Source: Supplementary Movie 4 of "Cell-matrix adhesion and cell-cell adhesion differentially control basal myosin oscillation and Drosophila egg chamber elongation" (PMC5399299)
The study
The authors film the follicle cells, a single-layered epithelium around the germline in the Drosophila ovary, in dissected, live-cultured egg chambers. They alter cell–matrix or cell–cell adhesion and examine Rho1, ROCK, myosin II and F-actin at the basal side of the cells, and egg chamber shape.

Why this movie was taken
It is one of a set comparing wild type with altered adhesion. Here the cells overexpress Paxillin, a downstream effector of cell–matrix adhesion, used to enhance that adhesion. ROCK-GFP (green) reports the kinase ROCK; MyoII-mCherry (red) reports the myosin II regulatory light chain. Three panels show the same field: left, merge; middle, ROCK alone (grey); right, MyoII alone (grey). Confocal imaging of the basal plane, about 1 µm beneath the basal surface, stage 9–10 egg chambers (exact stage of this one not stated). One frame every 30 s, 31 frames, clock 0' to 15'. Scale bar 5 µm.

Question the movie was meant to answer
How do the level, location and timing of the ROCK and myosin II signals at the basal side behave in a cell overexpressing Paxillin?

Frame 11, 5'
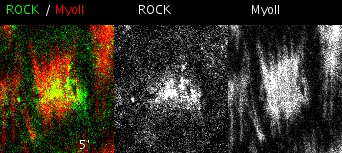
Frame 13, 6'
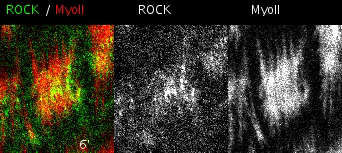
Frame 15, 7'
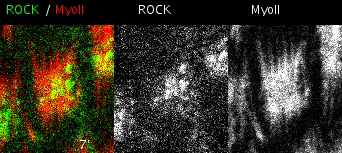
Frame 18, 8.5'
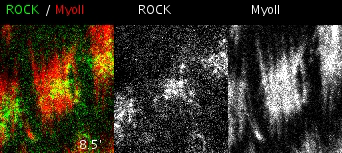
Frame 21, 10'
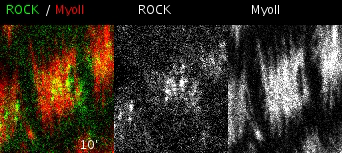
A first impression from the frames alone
The second ROCK surge reoccupies nearly the same sites as the first. Seen: as the first surge breaks up (5'-5.5') ROCK resolves into roughly three clusters: one medial, one elongated along the edge of the dense array, and one on the flank beyond a dark gap. At the second peak (12'-13.5') ROCK is again densest at about these three places, with the gap again visible. The medial and edge sites also keep remnants in between (7'-10'). Inference: the cell may keep a positional memory of recruitment, through residual ROCK, stable bundles or adhesions, instead of nucleating each pulse afresh. Known positive feedback in ROCK recruitment would favour regrowth from remnants. Excess Paxillin stabilising such sites is a guess.

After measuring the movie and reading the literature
ROCK pattern persists between surges; growth is elsewhere
In one Paxillin-overexpressing fly egg-chamber cell, the enzyme ROCK looks alike in two successive surges mainly because its fine streaks never fully disappeared, while the largest rise in the second surge is at a different spot.

This rests on one cell and one pair of surges. The tests that would generalise it (more Paxillin cells, photobleaching, labelled adhesions) cannot be run on these movies.

Basal stress fibres of follicle cells are loaded with myosin in pulses driven by ROCK. The first reader saw the second ROCK surge in a Paxillin-overexpressing cell return to about the same three sites, and suggested regrowth from remnants.

The recurrence is real. The array drifts by less than one pixel. ROCK maxima across the fibres sit at columns 53, 67 and 78 at the first peak and, among others, at 52, 69 and 78 at the second. With the broad envelope removed, the peak maps correlate at 0.47, against a ceiling of about 0.85 and a randomised-map spread of 0.12. Fine myosin pattern does not explain it (partial 0.46).

"Reoccupies" is the wrong word, though. The pattern is visible in every trough frame (r 0.42-0.61 with the first-peak map), and once the trough map is controlled for, peak-to-peak similarity falls to 0.05-0.16. Medial and edge sites keep about 60-65% of their signal; the flank dips but is back before the second surge.

The second surge does not amplify the old pattern. Mean ROCK rises 1.4-fold, yet the fine pattern falls to about 0.64-0.73 of its trough amplitude. Proportional regrowth, simulated with the same display clipping, predicts 1.23 +/- 0.08, and smooth addition 0.90 +/- 0.06. The data lie below both, so the old pattern also fades. The largest rise, +72, is on the left, a site the reader did not name. Clipping (11-19% of footprint pixels at the peaks) is a limit, and coarse regrowth is not excluded.

The one wild-type cell loses nearly all medial ROCK between surges and its surges match weakly, at 0.23-0.27. That neither shows nor excludes a Paxillin effect. Integrin and Talin knock-down cells have no surge to test.

The source paper plots the two surges and raised trough as averages (Fig. 2h); I found no map comparison. The nearest paper, PMC5865161, describes ROCK flow, self-activation and a ROCK recovery half-time near 15 s. If that holds here, a pattern lasting about 10 min implies stable sites with exchanging molecules; this is inference, and what holds the sites is untested.

Best reading: for this cell, a persistent ROCK pattern plus a surge with a largely different fine distribution. It is a modest extension of a known oscillator.

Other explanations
1. Regrowth from remnants by ROCK positive feedback (the reader's inference), about 10%. For: remnants exist; ROCK self-activation is published. Against: gain v residual r=-0.31, gain v independent peak-1 map -0.19, null sd 0.11, and pattern slope 0.64-0.76 against 1.23 +/- 0.08 for simulated proportional regrowth with clipping. Smooth addition predicts 0.90 +/- 0.06, so the data also fall below that: the old pattern fades somewhat. The two gain correlations share the trough map and so are biased negative; the slope test is the better one. Coarse regrowth on the same array is not excluded.
2. Array shape alone, about 10%. For: the flank gap is a MyoII gap. Against: survives envelope removal, offsets, phase-randomised maps and MyoII partialling. No unlabelled-GFP or membrane control exists.
3. Artefact (bleed-through, drift, splicing), under 5%.
4. Paxillin stabilises the sites: cannot tell. WT ROCK clears to near zero and matches weakly, but this is 1 cell v 1 cell with different magnification, interval and signal-to-noise.

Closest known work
Nearest: PMC5865161 (opened, selected passages): same tissue and reporters; ROCK starts at the junction and flows medially, with self-activation and phosphatase shut-off; ROCK FRAP half-time 15 s. Left as new: a fine-scale comparison of ROCK maps across two surges, in one cell.
PMC5399299 (source, opened): double surge and raised baseline as averages only.
PMC7263567 (opened, selected passages): integrin-mutant fibres oscillate more stochastically; no ROCK maps in the passages read.
PMC11001887 (opened, selected passages): later-stage basal pulses with focal adhesions and Paxillin; different stage and question.
PMC13646499 (opened, selected passages): ROCK1 recruited to pulsatile Rho zones; no site recurrence in the passages read.
PMC4759631: abstract in search only, not opened.

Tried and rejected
Drift, repeated frames and MyoII bleed-through as causes. Array shape alone. Surge-2 gain v surge-1 loss: 0.10 fine, 0.07 raw in the footprint, 0.19 raw in the array: no strong support for growth at the same places. A first simulation of gain v residual separated its alternatives poorly (+0.10 v -0.07), so it was replaced by the noise-corrected slope test. A WT analysis without registration or scale matching gave r=0.09, replaced by 0.23-0.27. By eye, integrin in Movie 10 lies mostly at fibre ends, so it does not obviously supply medial sites.

